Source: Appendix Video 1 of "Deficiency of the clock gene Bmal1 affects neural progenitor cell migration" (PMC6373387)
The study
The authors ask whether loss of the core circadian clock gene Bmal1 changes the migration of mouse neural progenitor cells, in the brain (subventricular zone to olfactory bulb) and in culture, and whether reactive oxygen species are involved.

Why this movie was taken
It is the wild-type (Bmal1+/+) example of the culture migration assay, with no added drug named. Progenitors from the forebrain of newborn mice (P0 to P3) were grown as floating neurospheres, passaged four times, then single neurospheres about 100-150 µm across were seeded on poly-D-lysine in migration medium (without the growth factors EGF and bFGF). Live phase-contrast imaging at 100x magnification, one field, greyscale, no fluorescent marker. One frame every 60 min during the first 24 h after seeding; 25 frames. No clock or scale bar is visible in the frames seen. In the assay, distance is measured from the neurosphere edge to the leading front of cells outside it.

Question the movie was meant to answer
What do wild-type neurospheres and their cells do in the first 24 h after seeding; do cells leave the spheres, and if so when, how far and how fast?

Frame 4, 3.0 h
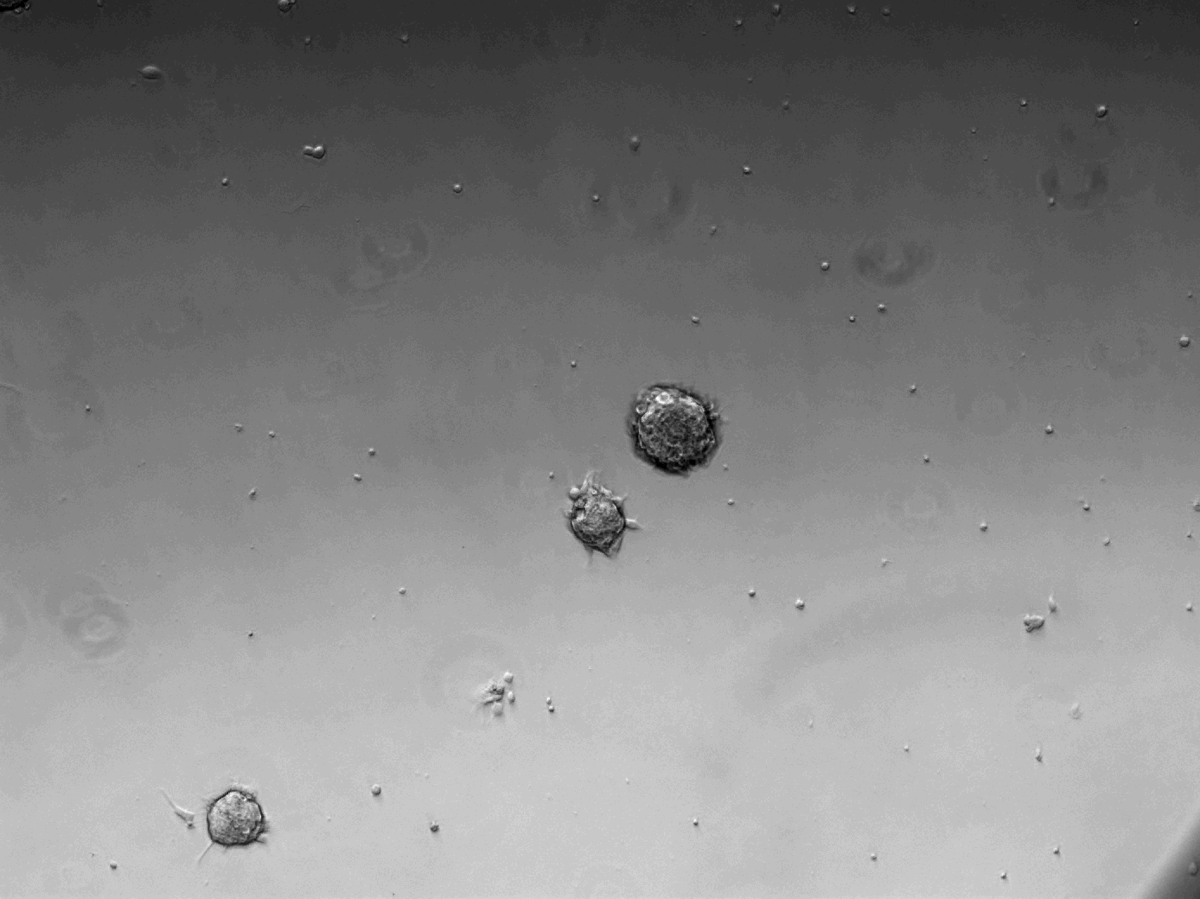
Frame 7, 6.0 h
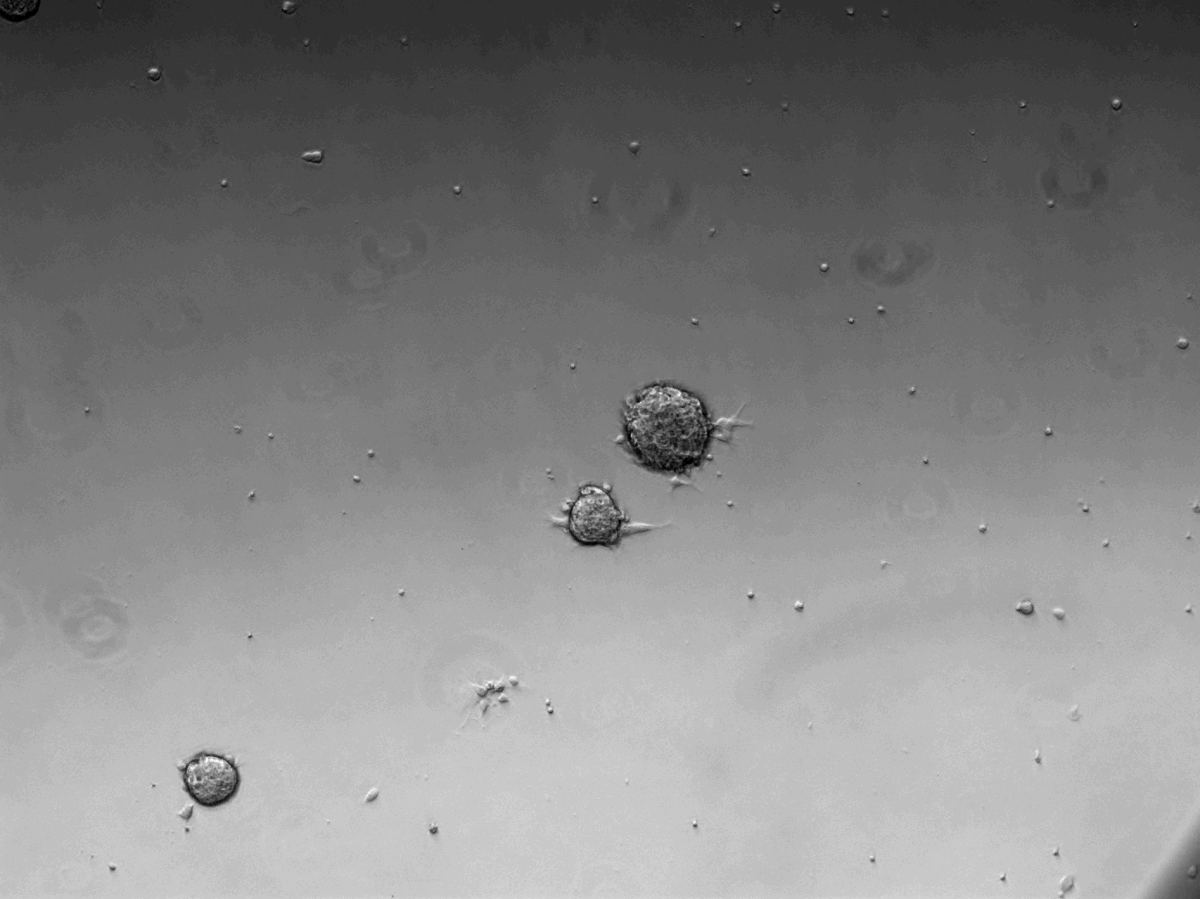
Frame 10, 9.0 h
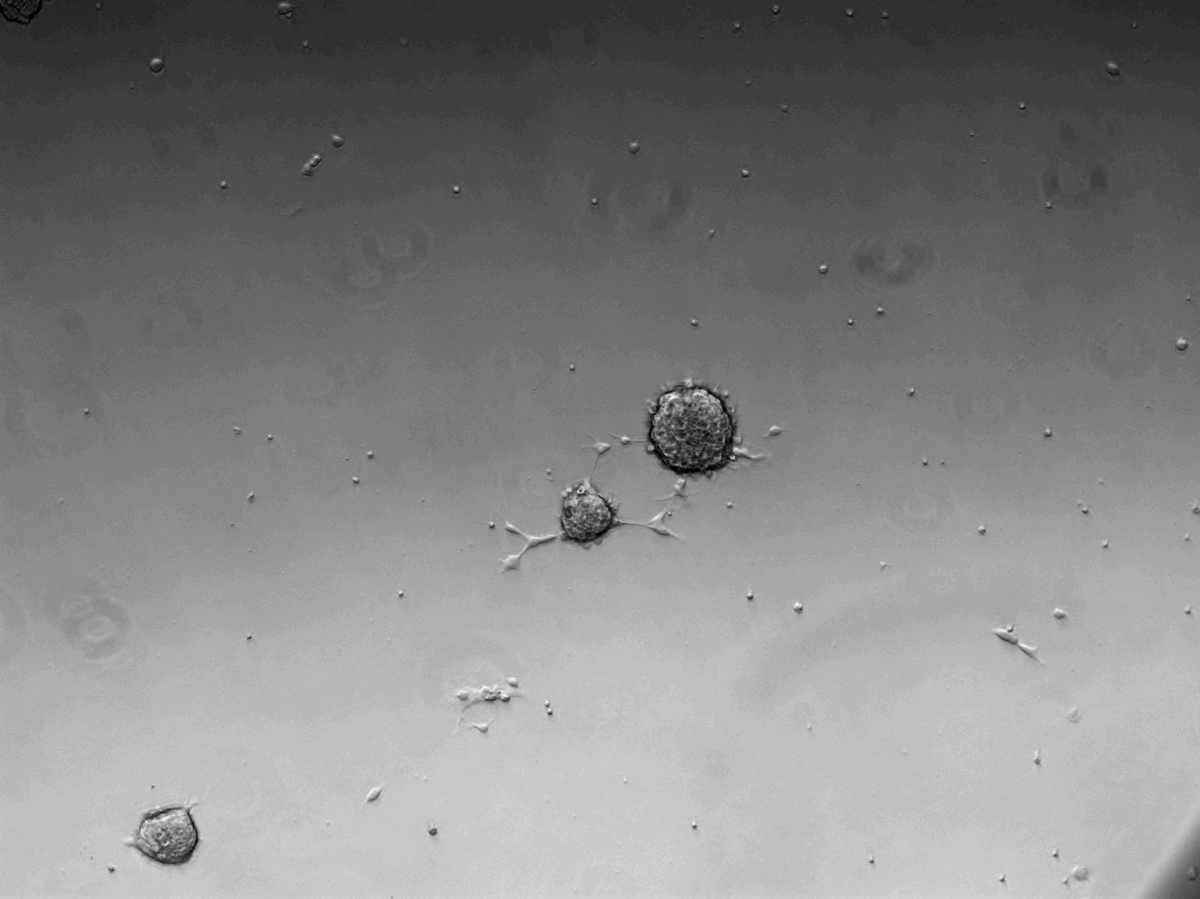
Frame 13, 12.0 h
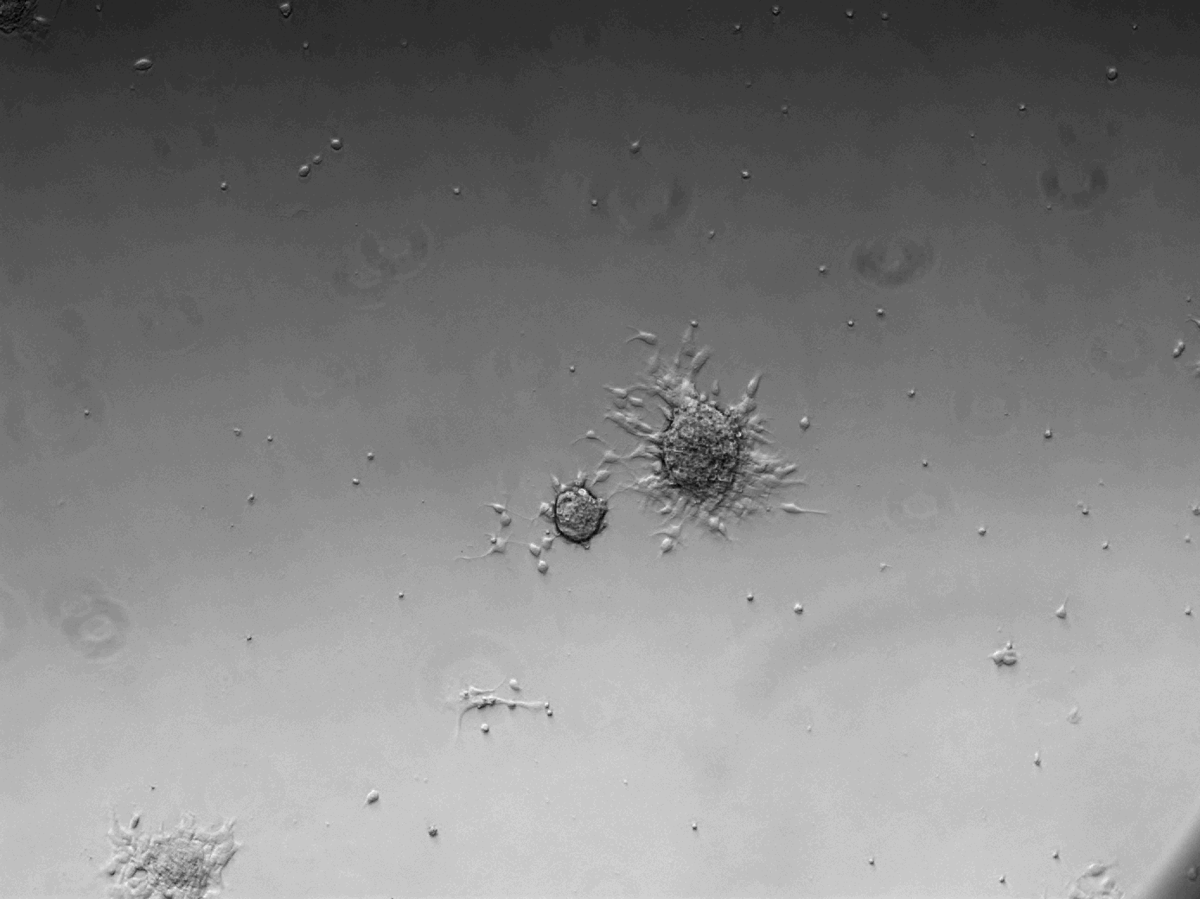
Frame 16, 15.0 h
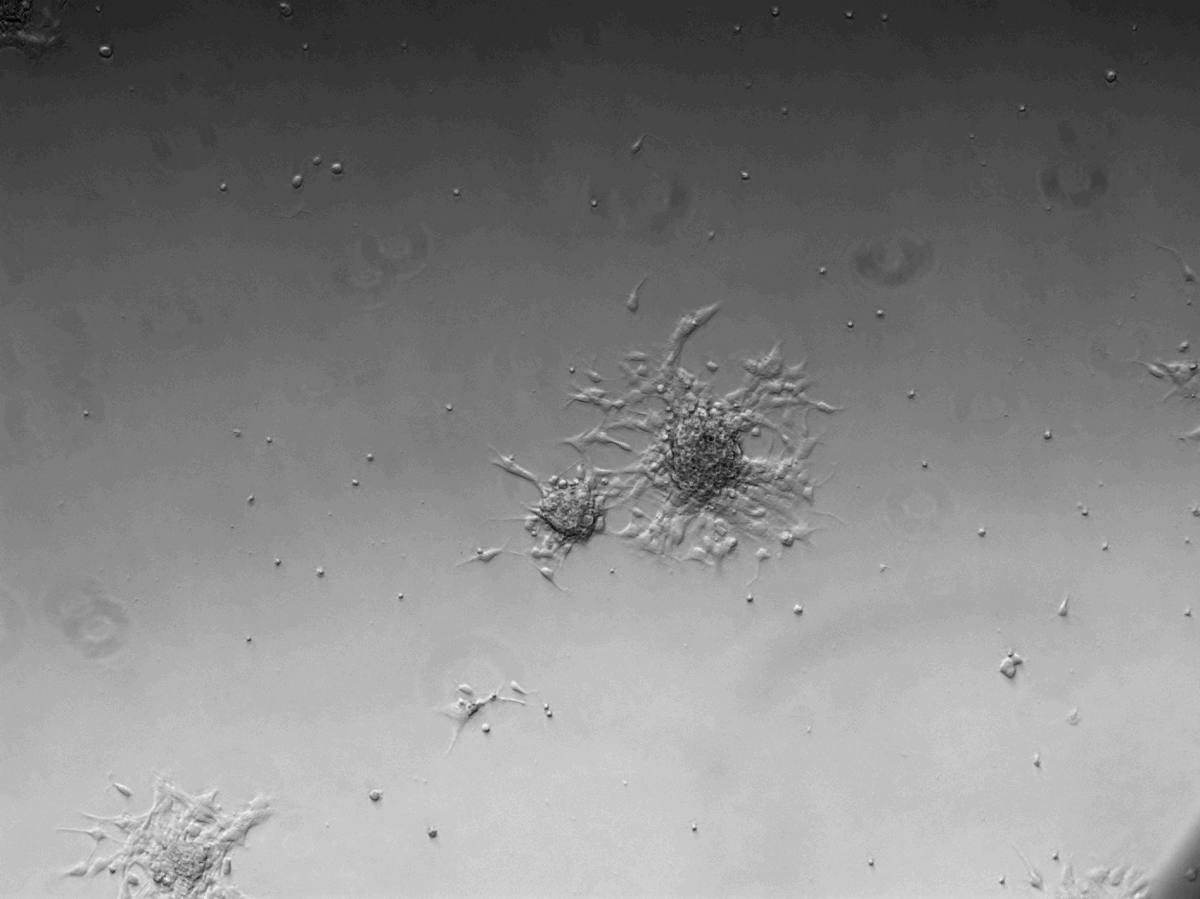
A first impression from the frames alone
Groups of very different size commit to spreading within the same few hours, as if on a shared timer. Seen: the lone knot opens and the isolated sphere turns angular at about 9 h. The isolated sphere flattens by 10 h. The large sphere grows a corona from 10 to 12 h. A sphere at one field corner loosens, and cells from spheres at or beyond the edges appear, at about 11 to 13 h. These groups range from a few cells to a full sphere and are far apart, so size alone or a travelling contact signal explains the timing poorly. Known: changing medium can reset circadian clocks in cultured cells, and growth-factor withdrawal starts slow changes in gene expression. Inference: the shared start at seeding may set an intracellular delay (new integrins or matrix, growth-factor signal decay, or a reset clock) that gates exit. This matters in a Bmal1 study, because a genotype could shift onset time rather than speed. The small paired sphere does not fit this timing, and few groups are visible.

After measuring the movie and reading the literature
Most brain-cell balls flatten hours after plating
In four movies, 16 of 20 scored balls or clumps of mouse brain progenitor cells flattened 6-11 hours into the recording, after a few cells had already trickled out, but two did so much later, two (plus at least four unscored clumps) much earlier, and nothing in the movies shows what sets the delay.

No cause could be tested: the movies carry no adhesion, transcription or clock marker and seeding was not staggered. I also ran no null test for synchrony. What follows is a count and a reading of it.

The first reader saw wild-type groups of different size begin to spread at about 9-13 h and proposed a shared timer. For three spheres this is right: the isolated sphere is round at 8 h and flat by 10 h, the large one loses its rim at 10-11 h, the corner one follows at about 11 h. Brightness, focus and stage are steady then. But the paired sphere waits until 15-16 h, the knot had processes in its first hours, and the bottom colony only enters the view. Single cells leave from the first hours, so what is delayed is the flattening of the whole sphere.

Across four movies, 16 of 20 groups flattened at 6-11 h by unblinded eye: 2 of 3 wild type, 5 of 7 Bmal1-/-, 3 of 4 with peroxide, 6 of 6 Bmal1-/- with catalase. At least four more clumps, unscored, were flat at 0-2 h. An automatic half-rise puts 11 of 16 in that window and none of the three wild-type spheres, which half-rise at 12-15 h.

Several results go against a clean timer. Eye scores show no size trend (p=0.26), but half-rise says smaller spheres are later within movies (p=0.044). Only about six to eight of 16 footprint traces are flat and then steep; others climb from 2-4 h. One catalase group opens at 10 h, half-rises at 19 h and is compact again later.

I favour, at about 55%, adhesion building up after common plating until it exceeds cohesion, as in spheroid wetting and in neurospheres that attach before they spread. Movement before flattening fits weak hold in only 6 of 17 spheres. A transcriptional delay after growth-factor loss is not excluded. A circadian gate is unlikely because the one Bmal1-/- movie shows the delay and rhythms are reported only after 3-4 days.

Figs 4 and 6 plot mean distance and velocity at 3 h steps; the text searched gives no onset. The useful residue is an assay caution: mean distance can mix flattening time with speed. A Bmal1 shift in onset is untested, with p=0.03 by eye and 0.31 by half-rise.

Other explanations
(1) Dedicated intracellular timer, e.g. transcription after EGF/bFGF withdrawal: about 20%; not tested. For: no size trend by eye, small groups at 8-9 h. Against: groups at 0-2 h and at 13-15 h, single-cell exit from the first hours.
(2) Neighbour contact or diffusible cue as main cause: about 10%. For: H2O2 lower spheres flatten as they touch; a spread clump bridges two Bmal1-/- spheres first. Against: main isolated sphere flattens on time alone, main paired sphere flattens late although it has a spreading neighbour.
(3) Sphere size: about 8%. By eye no trend; half-rise p=0.044 for smaller later, which goes against pure size-independence but follows spread area and imperfect tracking.
(4) Circadian clock reset gating exit: about 4%; no reporter, so not tested directly. Against: 5 of 7 Bmal1-/- groups flatten at 7-9 h in the one untreated Bmal1-/- movie. Their spread is not simply tighter than wild type: SD 3.1 against 2.6 h by eye with clumps, 0.9 against 1.5 h by half-rise. Rhythms in neurospheres reported only after 3-4 days.
(5) Chance alignment or imaging artefact: about 3%. Against: steady focus and brightness in main, recurrence in three movies. Focus and stage were not checked frame by frame in the others; the Bmal1-/- shift estimates were unreliable.

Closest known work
Nearest opened: PMC12442610: tumour spheroids on fibronectin, single-cell detachment with partial wetting against total wetting, delayed linear spreading in controls. Same kind of leak-then-spread behaviour; differs in cell type, substrate, and uniform sphere size.
PMC8340405 (opened): neurospheres attach in the first hours, timing depends on surface chemistry, spreading follows later (days). Same order; no per-sphere onset in the first 24 h.
PMC6373387 (opened, source): same movies, mean distance and velocity only.
PMC4380296 (opened): neurosphere circadian rhythms emerge after 3-4 days.
PMC4595423 (opened): plated spheres given 6 h to attach on poly-D-lysine; no migration onset in passages read.
PMC10610048 and PMC5691206: not opened, abstracts only.
LEFT AS NEW: per-group flattening times in these four movies (16 of 20 at 6-11 h) with their exceptions; not a new kind of phenomenon.

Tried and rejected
Connected-component growth: neighbours merge, unusable. First annulus tracker: circles slid off, not used. Second tracker kept with caveats: circles off-centre on the Bmal1-/- large sphere and main isolated sphere at 4 h, H2O2 low sphere unresolved. Knot segmentation failed and was redone crudely. My earlier statements that very small clumps flatten at once, that flattening is generally abrupt, and that spheres are generally weakly held beforehand were too wide and are withdrawn. Genotype shift: not established. Could not be run: blinded rescoring, a synchrony null, staggered seeding, reporter or translation-block tests.

